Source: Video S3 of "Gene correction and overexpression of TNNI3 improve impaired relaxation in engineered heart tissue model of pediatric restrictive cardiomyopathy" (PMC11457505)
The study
The authors made human induced pluripotent stem cells from a child with restrictive cardiomyopathy carrying a heterozygous TNNI3 (cardiac troponin I) R170W mutation, and an isogenic line with the mutation corrected. They differentiate both into cardiomyocytes, cast these in a fibrin/Matrigel hydrogel between flexible PDMS pillars to form engineered heart tissues (EHTs), and compare their contraction and relaxation.

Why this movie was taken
It is a representative view of an EHT after 2 weeks of culture, electrically paced at 1 Hz. It is an ordinary colour recording with no fluorescent marker: a single side view of one tissue held by two pillars. The caption names both R170W-EHT and Isogenic-EHT, but only one tissue is seen and the next video is the isogenic one, so this is probably R170W-EHT; this is not certain. Pillar spacing is given as 6.5 mm. No scale bar or clock is printed; the frame interval is not stated.

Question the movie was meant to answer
How do the tissue and its pillars behave under 1 Hz pacing?

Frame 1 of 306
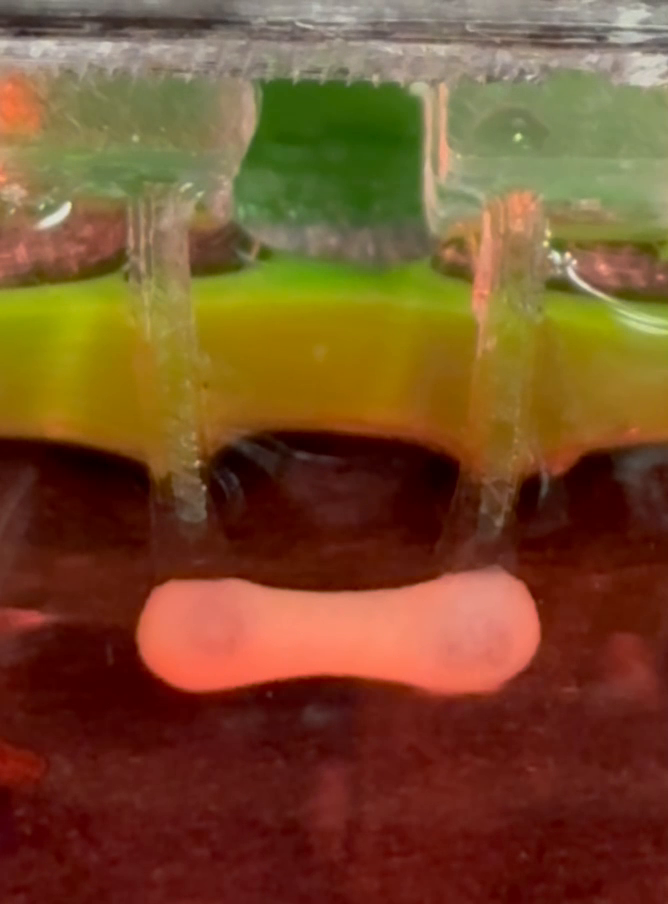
This engineered heart tissue is a strip of iPSC-derived cardiomyocytes, set in fibrin and Matrigel, that pulls on two flexible PDMS pillars. At 2 weeks the cells and gel form one compact, opaque dumbbell, with a thick cuff around each pillar end and a narrower waist between them. That shape fits cells compacting the gel against two fixed points, which in such tissues also tends to align cardiomyocytes along the long axis.

In cardiomyocytes generally, each electrical pulse triggers an action potential, calcium enters and is released from the sarcoplasmic reticulum, and calcium-bound troponin C draws troponin I off actin so myosin can pull. Relaxation needs calcium removal and troponin I restoring inhibition. R170W alters troponin I, so a mutant tissue might relax slowly or incompletely; this is probably that tissue. Pacing at 1 Hz fixes the beat rate, so pillar bending and recoil can report contraction and relaxation.

The pillars already lean toward each other, closer at the tissue than at their roots, which suggests the tissue bears tension, although refraction at the medium surface may exaggerate the tilt. One frame cannot separate resting tension from active contraction, so the beat phase is still unknown.

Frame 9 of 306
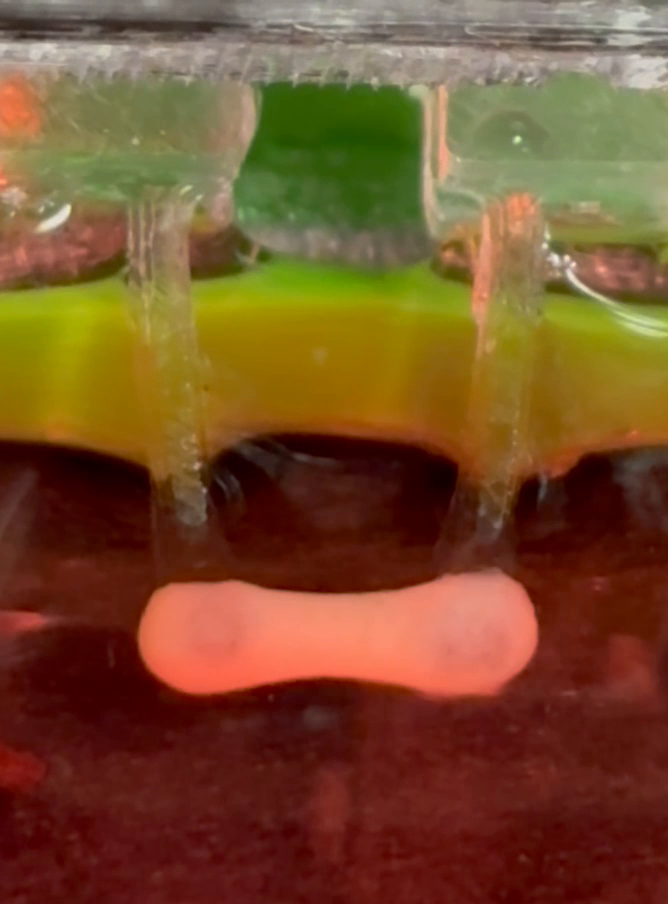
The tissue shortens by a little under 1% of its length as both cuffs move inward and the lower pillars lean toward each other, while the pillar roots keep their spacing. The shortening slows and has essentially stopped by about frame 7, so the cardiomyocytes are probably at or near the peak of a contraction that was already under way when the recording began. The tissue also sits slightly lower, but nearby fixed structures shift too, so that part is camera motion.

The inward movement fits crossbridges pulling against the elastic pillars until the rising resistance of the bent PDMS matches their force. Probably calcium has already freed actin sites from troponin I inhibition along the strip. Because the movement remains after the shared camera shift is removed and the two pillars move in opposite directions, it is real shortening rather than drift.

Only the end of this contraction is seen, so its full stroke is unknown. With no frame interval its speed cannot be judged, and neither can any effect of R170W. If this is active force, the cuffs should soon move back outward and then repeat the cycle.

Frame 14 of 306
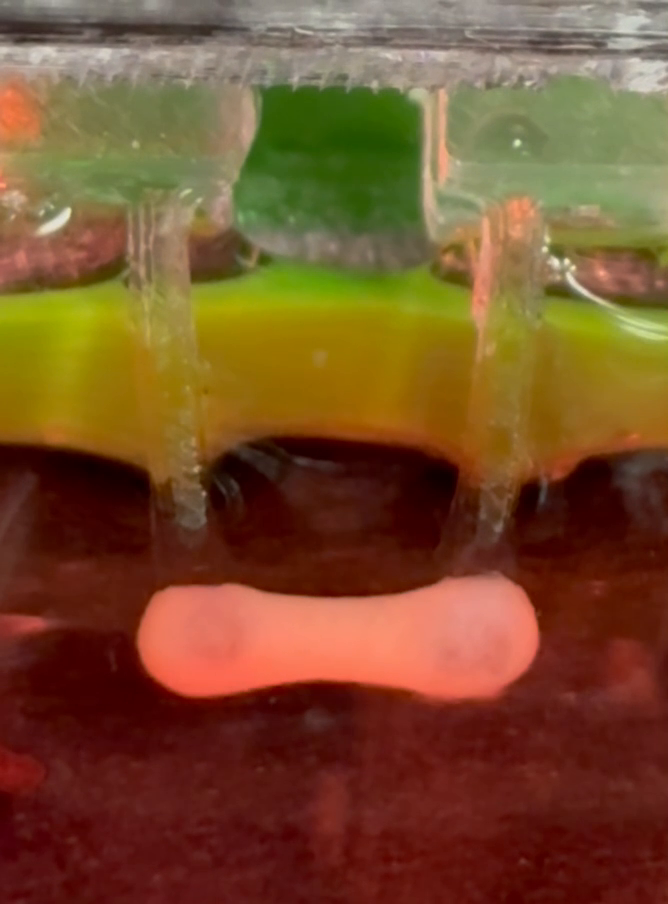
The tissue appears to relax slightly: both cuffs ease outward by a fraction of a percent of its length, recovering part or most of the earlier shortening, while the pillar roots keep their spacing. This is the return predicted if the earlier inward movement was active force, so it modestly strengthens that reading. The change is still near the measurement limit, and one in-and-out movement does not establish a rhythm locked to pacing. The downward shift is shared with the fixed parts and is not tissue movement.

If this is relaxation, the cardiomyocytes are probably clearing calcium into the sarcoplasmic reticulum and out of the cell, troponin I is again restraining actin, and crossbridges are detaching, letting the bent PDMS pillars stretch the tissue back. The pillars remain tilted inward, consistent with tension persisting between beats, but this view cannot separate compacted gel and passive stiffness from incomplete relaxation caused by R170W.

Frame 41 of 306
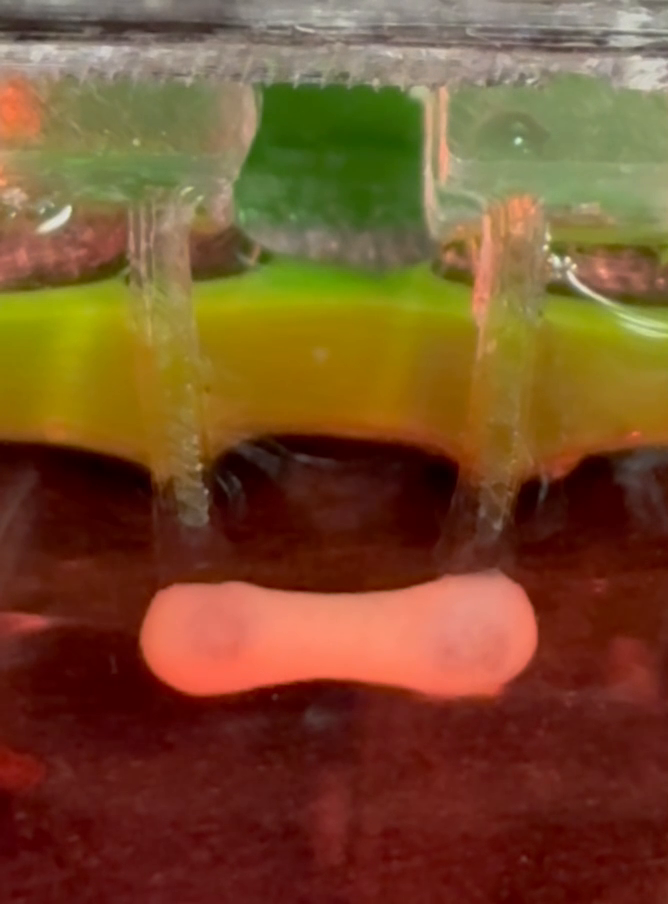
The tissue completes its relaxation and then contracts again, so the beat is now clear. Both cuffs keep moving outward until about frames 24-29, when the tissue is nearly 2% longer than at frame 14, then draw inward by almost 3%, leaving it about 1% shorter than at frame 14. The pillar roots keep their spacing, and the waist thins as the tissue lengthens and thickens as it shortens, so this is deformation rather than camera drift.

Frame 14 was therefore only early in relaxation. Probably calcium removal let troponin I inhibit actin again, and the elastic pillars restretched the tissue; the next pulse then rebuilt crossbridge force throughout the strip. The tissue ends shorter than at frame 9, so this contraction is deeper than the one before it, and successive beats need not be equal in strength.

The two short states are 32-34 frames apart, which would be close to 1 Hz if filming was near 30 frames per second. The main parts of lengthening and shortening each take about 9 frames, so slow relaxation from R170W cannot be inferred without the isogenic tissue.

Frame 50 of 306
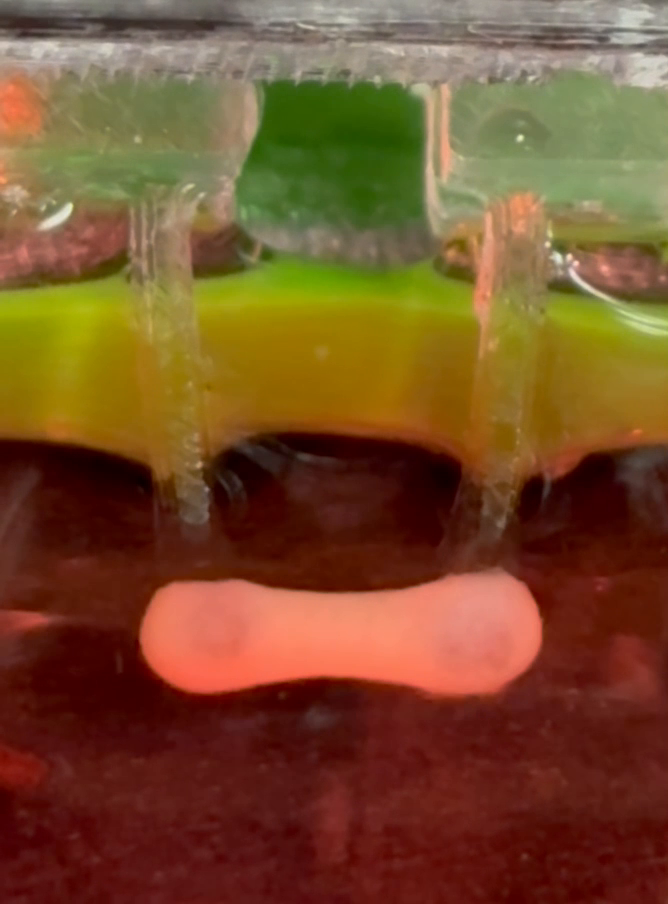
The tissue holds near peak shortening, then begins to relax. Its length barely changes until about frame 45, then increases by a little over 1% by frame 50. Crossbridge force probably first balances the pull of the bent pillars; as calcium is cleared and troponin I again inhibits actin, force falls and the stored elastic energy restretches the strip. The slow start followed by faster lengthening suggests a rounded force peak rather than abrupt release.

The recoil looks one-sided, as if only one cuff moved, but the camera drifts sideways at the same time. Relative to the pillar roots both cuffs move outward, and both lower pillars straighten. This is expected when one strip loads two pillars and its cells lose force together; the two ends need not move equally, because the pillars may differ in stiffness or attachment height.

This early relaxation resembles that after frame 9 and follows it by about 33 frames. It is still incomplete, so it gives no measure of R170W's effect.

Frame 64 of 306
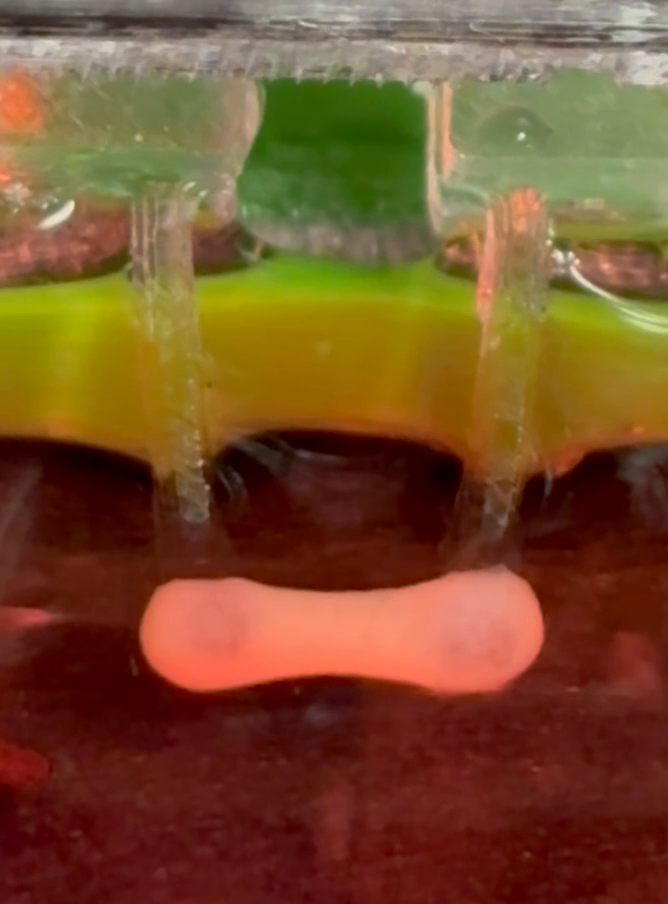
The tissue finishes relaxing, pauses only briefly at its longest length, and then starts to contract again. From frame 50 it lengthens by about 1.3% more, to a maximum around frames 56-58, then shortens by nearly 1% by frame 64. Once a sideways camera drift is discounted, both cuffs move outward by similar amounts and then inward together.

The slowing before the maximum fits crossbridge force falling toward its diastolic level while the pillars straighten and lose elastic pull. The renewed shortening probably means that the next pulse has raised calcium and begun to lift troponin I's inhibition along the strip.

Longest lengths near frames 27 and 58 are about 31 frames apart, strengthening the case for a regular beat. The whole recoil from the peak near frame 42 is about 2.5%, close to the shortening that preceded it, so the pillars restretched the tissue almost fully.

The main part of the lengthening takes about 9 frames and there is little flat rest after it. With so short a pause, this view cannot tell whether relaxation had ended or was overtaken by the next contraction, and R170W's contribution needs the isogenic comparison.

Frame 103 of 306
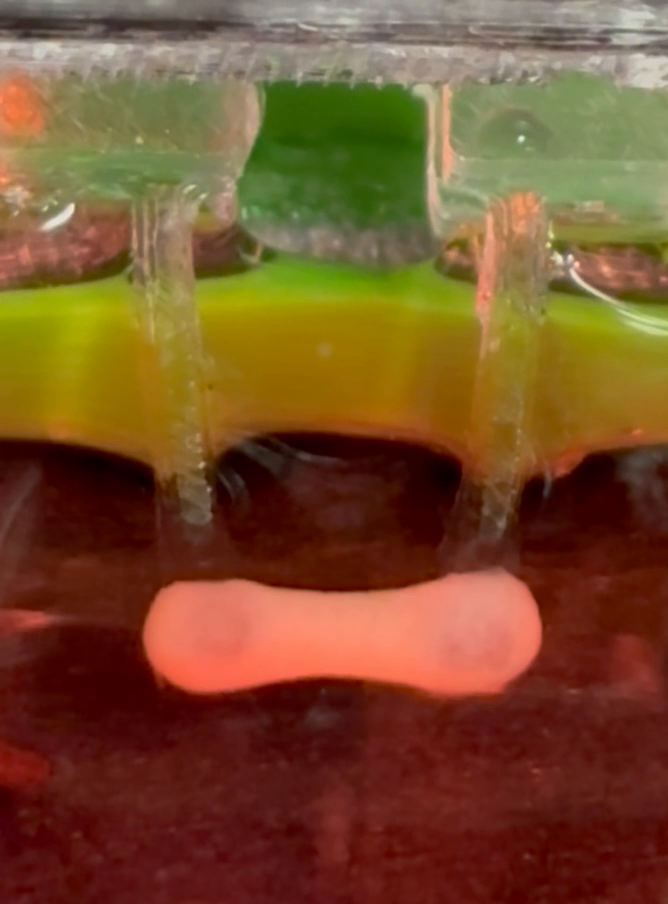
The tissue makes a weak contraction, relaxes, then contracts more strongly, so the rhythm continues but the beats are not equal. It shortens by only about 1.3% to a minimum near frame 70, is longest around frames 83-87, and is about 2% shorter by frames 97-103. The weak beat is less than half the size of the one that peaked near frame 42.

The weak peak arrives about 28 frames after the one before it and roughly 30 before the next, so a beat is reduced rather than dropped. Less calcium may have been released, fewer cells may have been recruited, or a second, slower contraction may be adding to some beats and not others; the movement alone cannot choose between these.

In each phase both cuffs and both lower pillars move in opposite directions while the roots keep their spacing, as expected if the cardiomyocytes are activated nearly together along the strip. The main part of the strong shortening takes about 8 frames and of the lengthening before it about 9, so there is no clear asymmetry here that could point to slow relaxation from R170W. From frame 97 the strip is held short with almost no change in length, probably with crossbridge force balancing the bent pillars.

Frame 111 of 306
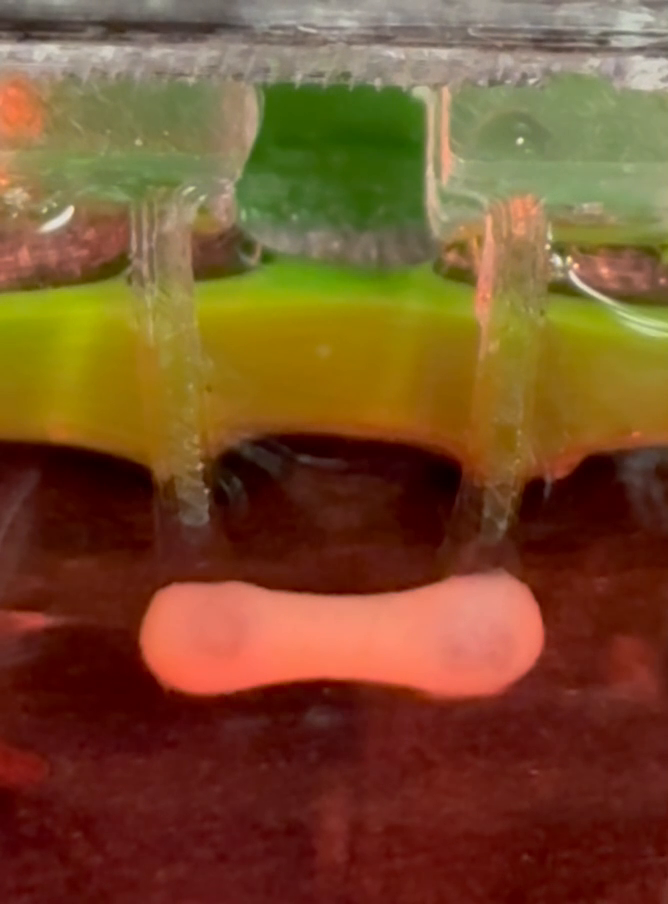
The tissue relaxes from its latest peak: after being held short since about frame 97, it begins to lengthen just after frame 103 and is about 1.3% longer by frame 111, with no end to the recoil yet. Both cuffs move outward while the pillar roots keep their spacing, so two bent pillars are straightening against one strip.

Crossbridge force is probably falling throughout the strip as calcium is cleared and troponin I again blocks actin, letting the pillars' stored elastic energy restretch the cells. The hold of about seven frames before the recoil resembles the shorter one after frame 41, so a rounded force peak recurs.

Short states near frames 8, 42, 70 and 100 fit a beat of roughly 30 frames, although the peaks differ in size. The recoil so far recovers about two thirds of the preceding 2% shortening. R170W's effect cannot be read from this beat without the isogenic tissue.

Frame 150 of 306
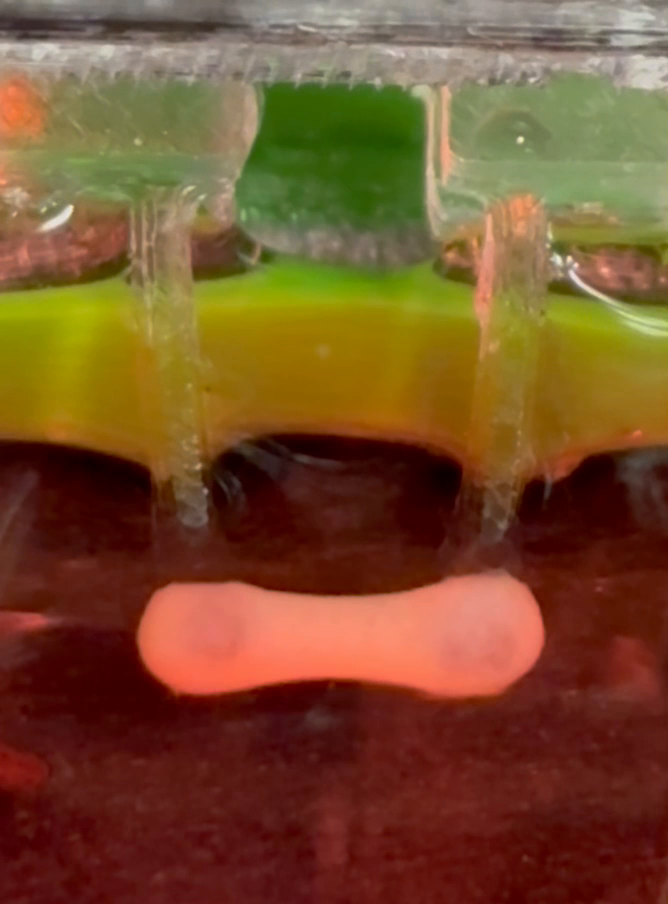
The tissue completes one full beat and returns to its relaxed length. It finishes lengthening by about frame 117, shortens by about 2% to a minimum around frames 129-134, re-extends to a maximum near frames 147-148, and has just begun to shorten again by frame 150. Both cuffs move while the pillar roots keep their spacing, so the cardiomyocytes are bending the pillars and then being restretched by them.

This minimum falls about 30 frames after the one near frame 100, and its stroke is nearly the same, so these two neighbouring beats match better than the pair before them. The long states near frames 117 and 147 are also equal within measurement error, so the cells seem to recover similarly between these beats, with no visible build-up of diastolic tension. Calcium clearance and troponin I inhibition probably keep pace with the beat here. A constant residual tension, as R170W might cause, would still go unseen.

The main part of shortening takes about 8 frames and of lengthening about 9, with only a momentary turn at the longest length. The tissue is thus almost always moving, and how fully its cells would relax given more time is not shown.

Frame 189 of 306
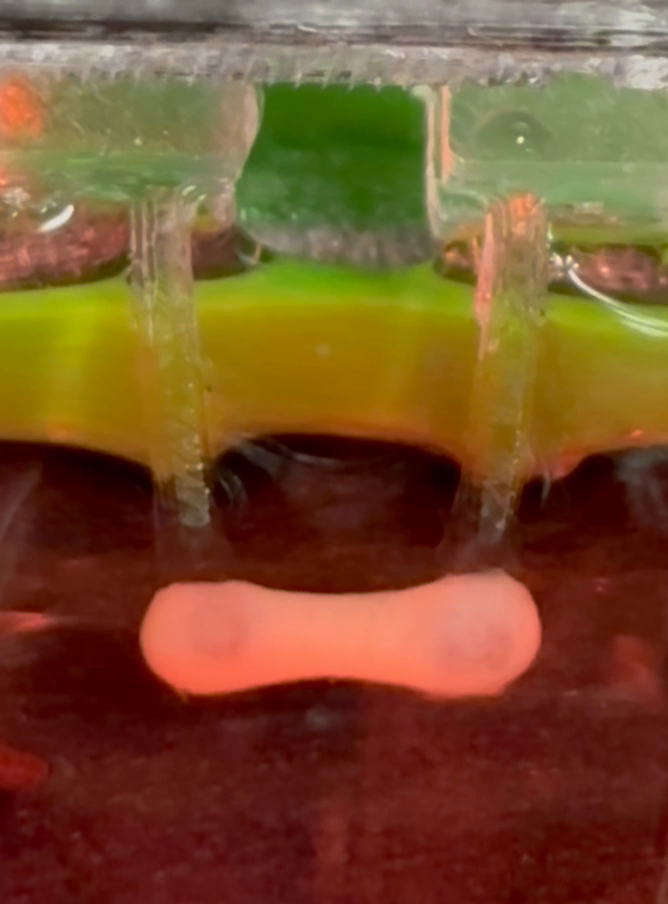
The tissue contracts, relaxes only partly and contracts again, with smaller strokes than in the beats before. It continues to shorten from frame 150 to a minimum near frames 160-163, about 1.6% below its last long state. It then lengthens by only about 1%, to a maximum around frames 174-178 that is about 0.5% shorter than the previous long states, and shortens by about 1.3% to a new minimum near frames 186-189. Both cuffs move inward and outward together while the pillar roots keep their spacing.

Probably each pulse still raises calcium, frees actin from troponin I and lets crossbridges bend the pillars, but less force is developed in these beats, and some force or stiffness lingers at the intervening long state. Smaller calcium release, incomplete recruitment of cells, or a second slower contraction overlapping the regular ones could each do this. Incomplete diastolic release is also what a troponin I mutation might favour, but it appears after one beat only, so it cannot be put down to R170W.

The short states remain about 25-30 frames apart, so no beat is dropped; the rhythm holds better than the strength.

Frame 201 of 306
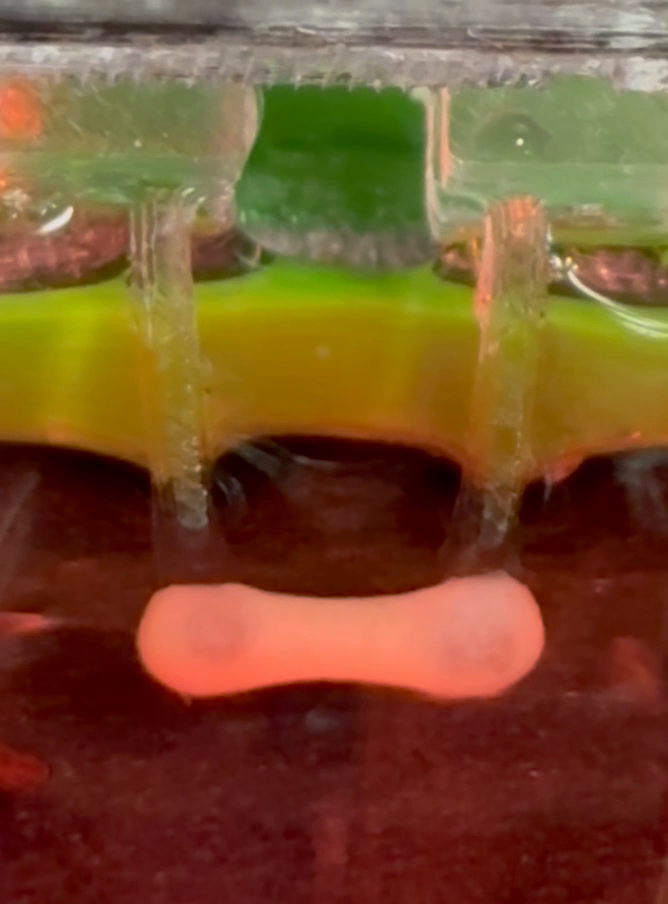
The tissue holds its contraction briefly, then relaxes. Its length barely changes from frame 189 to about 191, then increases by roughly 1.7% by frame 201, with no clear end to the recoil yet. Both cuffs move outward by similar amounts while the pillar roots keep their spacing, as expected when the cardiomyocytes' force falls along the whole strip and two bent pillars restretch it.

The hold resembles those after frames 41 and 97, so a rounded peak recurs. Probably crossbridges still balance the pillars while calcium begins to fall; force then drops as troponin I regains control of actin.

The tissue is already about 0.5% longer than at its last long state near frame 175, so the incomplete recovery seen there does not persist: the cells can still let go to their earlier relaxed length. A peak near frames 186-190 lies about six beats after the one near frame 8, supporting a period close to 30 frames. R170W's effect on relaxation stays untested without the isogenic tissue.

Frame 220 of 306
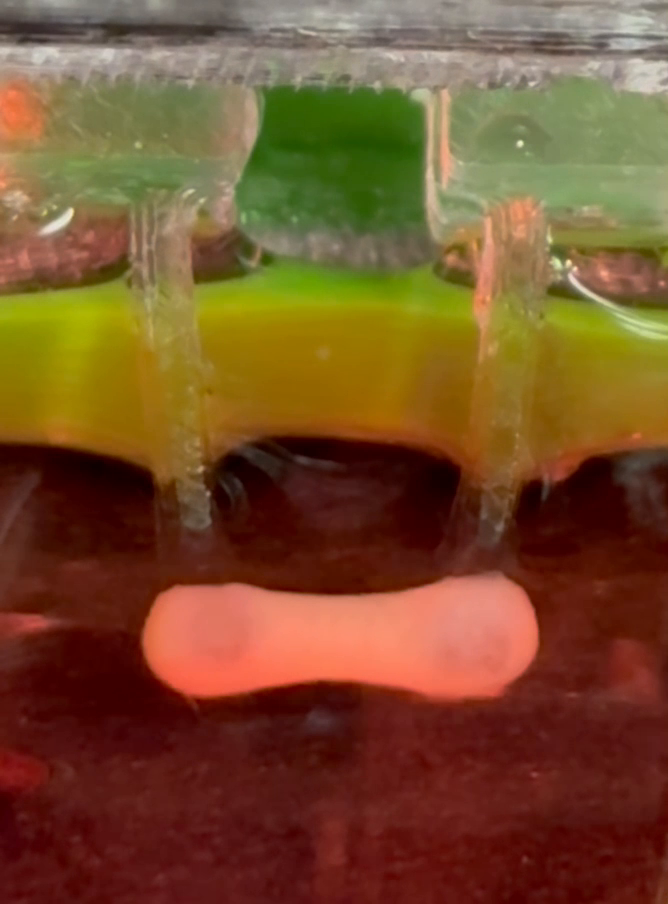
The tissue slowly reaches its longest length of the recording so far and then makes its strongest contraction so far. It lengthens by a further 0.4% from frame 201 to a maximum at about frames 205-207, begins to shorten by frame 208, and is just over 3% shorter by frame 220. Both cuffs are drawn inward, the lower pillars bend toward each other while their roots keep their spacing, and the waist thickens clearly.

The slow last stage of lengthening suggests that crossbridge force was still falling while the nearly straightened pillars had little pull left. There is no flat rest before the turn, so a settled diastolic level is not shown. The shortening that follows is probably calcium lifting troponin I's inhibition along the whole strip.

The strongest stroke starts from the greatest length. In heart muscle generally, stretch raises force through length-dependent activation, which could contribute, but other long starts were followed by weaker beats, so length alone does not explain it. More complete calcium reloading, or a second contraction adding to this beat, is also possible. The strength of the beat clearly varies, and this is not a tissue losing force.

